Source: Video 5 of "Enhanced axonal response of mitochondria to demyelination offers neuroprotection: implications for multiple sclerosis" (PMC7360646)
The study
The authors ask how mitochondria in neurons behave when axons have or lack myelin, using mouse cerebellar slice cultures, cultured dorsal root ganglion neurons, mice and human autopsy tissue.

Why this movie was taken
It belongs to a set of live recordings of Purkinje cell axons in cerebellar slices from mouse pups. By file order it should be a myelinated axon (the control for slices demyelinated with lysolecithin); the file itself carries no label, so this is not certain. Mitochondria carry the photoconvertible protein mEOS2, delivered by lentivirus. Just before filming, a 405 nm laser converted mitochondria in the proximal 50 µm of the axon from green to red. Red marks mitochondria already in that segment; green marks unconverted mitochondria from outside it. Single panel, about 85 µm of proximal axon, cell body side probably at the left as in the paper's figure. Each image is a stack 8–12 µm deep. One frame per minute for 20 min. No scale bar or clock.

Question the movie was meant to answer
Do mitochondria enter or move along this axon segment during filming, and if so from which side, how many and how fast?

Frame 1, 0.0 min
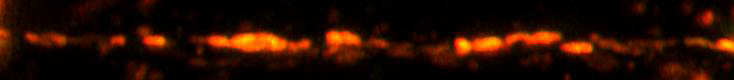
This is the first stretch of a Purkinje cell axon, the output cable that carries the cell's spikes toward the deep cerebellar nuclei. Its mitochondria supply ATP, much of it for the Na⁺/K⁺ pumps that restore ion gradients, and buffer calcium. In axons generally, most mitochondria sit docked, while a minority ride microtubules, kinesin-1 carrying them away from the soma and dynein back, held through Miro and TRAK adaptors; cerebellar slices may be busier, since one study scored 69% of axonal mitochondria as motile when any movement in 20 min counted (PMC4551771). If this is the myelinated control, it sets the baseline traffic against which demyelinated axons are compared. Photoconversion makes the resident mitochondria a marked population, so any organelle carrying mainly unconverted mEOS2 must have come from outside the segment.

At the start, the residents form a discontinuous single file of rods, mostly about 3–7 µm long if the field spans 85 µm, with one thicker run of roughly 14 µm that is probably several mitochondria end to end or overlapping. Fainter mitochondria, or ones deeper in the stack, lie between them. Nearly all carry converted mEOS2, even toward the far end, and I see no clearly unconverted newcomer. The thick cluster's core and the proximal end of the far row retain some unconverted signal, probably incomplete conversion, so mixed signal alone will not prove arrival. One frame cannot show which mitochondria are moving.

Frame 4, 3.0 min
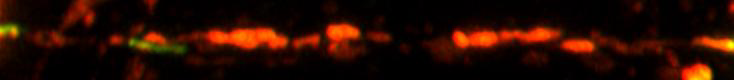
The axon is importing mitochondria from the cell body side, assuming the soma is at the left. By 1 min, a slender mitochondrion about 6 µm long, rich in unconverted mEOS2, overlies the first resident. If the same organelle is followed, its leading tip advances about 10 µm in the next minute (0.17 µm/s), then only 3–4 µm (0.06 µm/s) as it slides alongside a docked resident. This directed run fits kinesin-driven anterograde transport. The slowdown could be motor pausing or crowding; one frame per minute cannot separate them. The first resident reappears dimly behind it, so the two probably overlapped without fusing. By 3 min a second mixed-signal mitochondrion appears at the proximal edge.

The residents largely hold position, as docked mitochondria would, although a small piece beyond the thick cluster shifts distally by about 1 µm. The share of unconverted signal in the residents falls by about a third within 3 min while their converted signal does not fall, so the unconverted form is probably being bleached or further converted by the imaging light. Brief unconverted signal near the distal end lies off the main file and does not establish retrograde entry.

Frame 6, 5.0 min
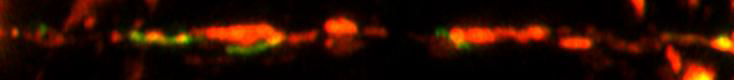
The axon keeps importing mitochondria from the presumed soma side, and the first newcomer's slowdown now looks like a pause. If the same organelle is followed, it runs about 9 µm by 4 min (0.15 µm/s), then only about 2 µm as it lies alongside the thick docked cluster. It stays near 6 µm long, so it is probably bypassing residents without fusing. A fainter unconverted patch about 2–4 µm long remains at 4 min beside the resident it has just left: a portion shed there, or a separate mitochondrion that had been overlapped. The second import fully enters and advances about 7 µm, then 13 µm (0.12, then 0.22 µm/s). Such stop-and-go runs fit kinesin motors alternating with pauses or brief tethering.

At 5 min, unconverted signal also appears beside the proximal end of the far resident row. It could be a faster anterograde mitochondrion, about 24 µm in one minute, which would change the identities above, or a retrograde one: a mitochondrion near the distal end at 4 min would have to cover about 26 µm (0.4 µm/s). The patch carries a smaller share of converted mEOS2 than either candidate, so it may instead have slipped in from the far side between frames. One frame per minute cannot decide. The main residents stay docked.

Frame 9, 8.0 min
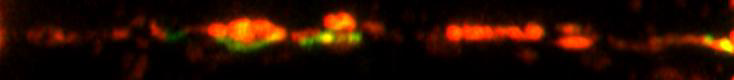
The second imported mitochondrion overtakes the first, so neighbouring mitochondria are regulated individually. The first newcomer stays parked beside the thick docked cluster. The second, brighter and roughly 7 µm long, advances about 13 µm by 6 min (0.21 µm/s). It then creeps about 3 and 4 µm in the next two minutes (0.05–0.07 µm/s), emerges from the overlap and lies beside the next resident. Its preserved length and brightness argue against lasting fusion; crowding, or a shift in motor and tether balance, probably slows it.

The unconverted mitochondrion near the far residents probably moves back toward the presumed soma. A blurred patch is still there at 6 min, and a 4 µm organelle lies 4–6 µm closer at 7 min. It carries far less converted mEOS2 than the soma-side imports, which favours dynein-driven transport from the far side over fast anterograde entry; it is not separable at 8 min. The unconverted patch beside the second resident fades and is gone by 7 min, when a similar small body lies near the proximal edge: it may have run back about 13 µm, or the body is a fresh import. Another piece just short of the thick cluster at 8 min cannot be linked securely. A speck of unconverted mEOS2 also waits just inside the distal edge from 6 min. The main residents stay docked; the far row's dimming at 6 min is a focus change.

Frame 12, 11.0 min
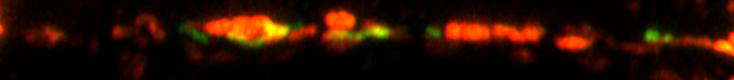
The axon now gives its clearest evidence of traffic from the far side. A mitochondrion carrying mainly unconverted mEOS2, waiting just inside the distal edge, advances about 1 µm toward the presumed soma by 9 min and, if it is the same organelle, about 6 µm more by 10 min (0.1 µm/s), then stops. Dynein would be the likely motor, so two-way exchange occurs here. By 11 min it shows as two bodies about 2 µm apart, either divided or two neighbours parting.

The second import advances another 4–5 µm by 9 min, then stalls and slips back about 1 µm, keeping most of its length; tethering or balanced opposing motors could explain this.

The earlier retrograde mitochondrion probably continues inward. At 9 min a nearly unconverted strip touches the proximal side of the resident beyond the thick cluster, at 10 min unconverted signal in the cluster peaks, and at 11 min a 3–4 µm unconverted piece lies at the cluster's soma-side end. Its very low converted content matches the earlier traveller better than the soma-side imports, and the path implies about 0.1 µm/s. Continued import remains possible, because the passage through the cluster is hidden.

A small unconverted mitochondrion also appears just proximal to the far row at 10 min and stays: a fast anterograde run of about 13 µm, or another arrival from the far side. A narrow gap in that row may be fission or neighbours separating.

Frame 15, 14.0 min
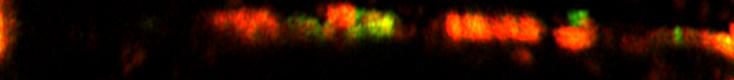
The axon carries on two-way traffic, and the mitochondrion that entered from the far side resumes its journey. By 12 min it appears about 6 µm closer to the presumed soma (0.1 µm/s), then creeps about 2 µm and settles beside a docked resident, as expected if dynein drives it until tethering or crowding intervenes. Its smaller partner does not follow; it drifts about 1 µm the other way and holds. The unconverted piece proximal to the far row is gone by 12 min. A 19 µm anterograde dash to the resident beyond the row is possible but less likely; it may have joined the distal end of the second import, which lengthens by about 2 µm in the same minute and then slips back.

Beside the thick cluster, unconverted signal fades while a mixed mitochondrion emerges distally, probably the first import restarting after its long pause.

The piece behind the cluster now behaves as a retrograde traveller. Mitochondria of the same 3–4 µm length and the same very low converted content lie progressively nearer the soma at 12 and 13 min (0.12–0.15 µm/s), passing two faint residents, as dynein transport would produce. A second, smaller piece appears at the cluster's soma-side end at 13 min and is faintly visible about 3 µm nearer the soma at 14 min. Blur at 14 min makes losses there unreliable; the main residents stay docked.

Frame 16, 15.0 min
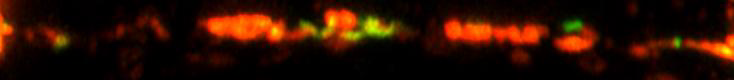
The axon's residents are still docked, and most imported mitochondria are now paused beside them. The thick cluster and the dim proximal residents return at their earlier positions as focus recovers, so the apparent losses at 14 min were optical, not removal or fragmentation.

Beyond the thick cluster, mixed and unconverted mitochondria now form a thin, uneven chain that curves along the proximal side of the next resident. The first import has probably crept 1–2 µm distally toward the second, which holds its place. That resident's proximal half now has a larger unconverted share than at 12–13 min. The curved outline favours an import lying over it, but fusion with exchange of matrix protein is not excluded. The mitochondrion from the far side stays beside its resident, and the small piece left behind it has not moved, as expected if both are tethered.

A small mixed mitochondrion is visible about 7 µm inside the proximal edge. It carries far more converted mEOS2 than the retrograde traveller seen there at 13 min, so it is probably a different organelle. It could be the smaller piece that left the cluster's soma side at 13 min, now about 10 µm further back (0.17 µm/s), or a fresh import; the blurred previous frame leaves its direction unresolved.

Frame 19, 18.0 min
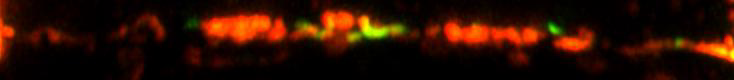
The axon takes in another mitochondrion from the presumed soma side. A small organelle carrying mainly unconverted mEOS2 appears just inside the proximal edge at 16 min. If it is the same one, it runs about 12 µm by 17 min (0.2 µm/s), then 7–8 µm (0.13 µm/s) to reach the thick docked cluster, as expected for kinesin-driven transport. The mixed mitochondrion near that edge is gone by 16 min. The newcomer lies about 5 µm nearer the edge but carries a smaller share of converted mEOS2, so it is probably not the same organelle; the mixed one most likely left toward the soma, though a distal run hidden by residents is possible.

The mitochondrion from the far side stays parked until 17 min, then tilts and shifts about 2 µm toward the soma, suggesting its tether has loosened or dynein has re-engaged.

The paused imports beyond the thick cluster rearrange locally into a sharper bent form, one limb richer in converted mEOS2. Unconverted signal over the proximal half of the neighbouring resident peaks at 17 min and drops by 18 min, so much of it comes from an import shifting across the resident. Fusion could mix the two forms, but overlap within the stack explains this equally well. The main residents and the piece left near the distal end remain docked.

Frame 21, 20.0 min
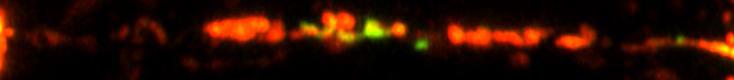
The axon sends its distal-side mitochondrion back toward the presumed soma again. If it is the same organelle, the small unconverted mitochondrion leaves its resident and passes alongside the far row, covering about 8 µm by 19 min and 7 µm by 20 min (0.12–0.13 µm/s). This looks like a released tether and sustained dynein transport, strengthening the retrograde interpretation.

The latest soma-side import probably slides onto the thick cluster: at 19 min unconverted signal rises within the cluster about 4 µm beyond its last position, and by 20 min this has gone, so it may be hidden there. Among the paused imports, the bent form breaks up: a compact mitochondrion rich in unconverted mEOS2 stays put, and a rounded, converted-rich body lies about 3 µm distal. Fission is possible, but the earlier converted-rich limb sliding past, or a dim neighbour moving in, fits as well.

The main residents stayed docked for 20 min. Traffic came from both sides: probably three soma-side imports, and probably two mitochondria travelling toward the soma, one crossing most of the segment between 5 and 13 min and one still under way. Runs were mostly 0.1–0.2 µm/s between pauses.

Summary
This proximal Purkinje axon, presumed myelinated, combines a docked mitochondrial population with a small mobile one. Docked mitochondria provide local ATP and calcium buffering; the mobile ones can redistribute that capacity. The main residents, carrying converted mEOS2, kept their places for 20 min, and their apparent loss at 14 min was a focus change. Mitochondria rich in unconverted mEOS2 entered from the presumed soma side by 1 and 3 min and again at 16 min. The first two ran, paused and passed beside residents; the second overtook the first by 8 min. Both probably settled beyond the thick cluster, while the third reached the cluster at 18–19 min and became indistinguishable. Traffic toward the soma was about as strong. A nearly unconverted mitochondrion seen beside the far row at 5 min and proximal to it at 7 min probably crossed past the cluster and neared the soma side by 13 min. A second waited at the distal edge from about 6 min, moved in at 9–10 min, paused twice, then ran toward the presumed soma from 18 to 20 min. Kinesin and dynein, known to drive these directions in axons, are the likely motors, with tethering, crowding or balanced motors causing the pauses. The movie shows none of these molecules, nor any change in ATP.

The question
Partly answered. Mitochondria clearly enter and move. Probably three came from the presumed soma side (0–8 and 16–19 min) and probably two travelled from the far side (5–13 and 9–20 min). Smaller unconverted pieces near the soma side at 4–8 and 13–15 min could add to either count. Runs were mostly 0.1–0.2 µm/s, separated by pauses lasting minutes, so net progress was slower. Counts depend on linking organelles across one-minute gaps, through overlap and the 14 min blur. Speeds assume an 85 µm field and miss brief stops. The soma's side and the myelin state are unconfirmed, and one axon without its demyelinated counterpart cannot show what myelin changes.

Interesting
1. Imports gathered just beyond the thick cluster from about 8 min and stayed to 20 min. This could be a local docking site, perhaps near the axon initial segment or a myelin boundary, or simple crowding. Confidence in the gathering is moderate; in its cause, low. Staining the same axon for ankyrin-G, Caspr and myelin, or perturbing syntaphilin, would test it.

2. Imports lay beside residents for minutes, yet the thick cluster and far row showed no lasting gain: their unconverted share fell in the first 3–4 min, and the cluster's later rise, to about twice that level at 10 min, reversed once the imports left. The exception is the resident just beyond the cluster, whose proximal half stayed richer in unconverted mEOS2 from 15 to 20 min, probably because an import still lay over it. Fusion may be infrequent here, but residual unconverted signal, changing focus and stack overlap keep confidence low to moderate. Faster, higher-resolution imaging with mitofusin loss, or photoactivating a matrix protein in one mitochondrion, would test it.

3. The two retrograde travellers carried much less converted mEOS2 than the first two soma-side imports. This would follow if the 405 nm light also reached some mitochondria near the soma, or if those had mixed contents with converted ones, while distal mitochondria were untouched. Confidence is low to moderate, since overlap and focus alter the ratio. Imaging the soma and distal axon just after conversion would test it.

4. The distal mitochondrion appeared as two bodies at 11 min; the smaller stayed behind, shifted about 1 µm distally, and remained to 20 min. Fission could separate mobile from tethered portions, but two neighbours could simply have parted. Confidence is low. Imaging every few seconds with an outer-membrane marker and Drp1 would distinguish these.

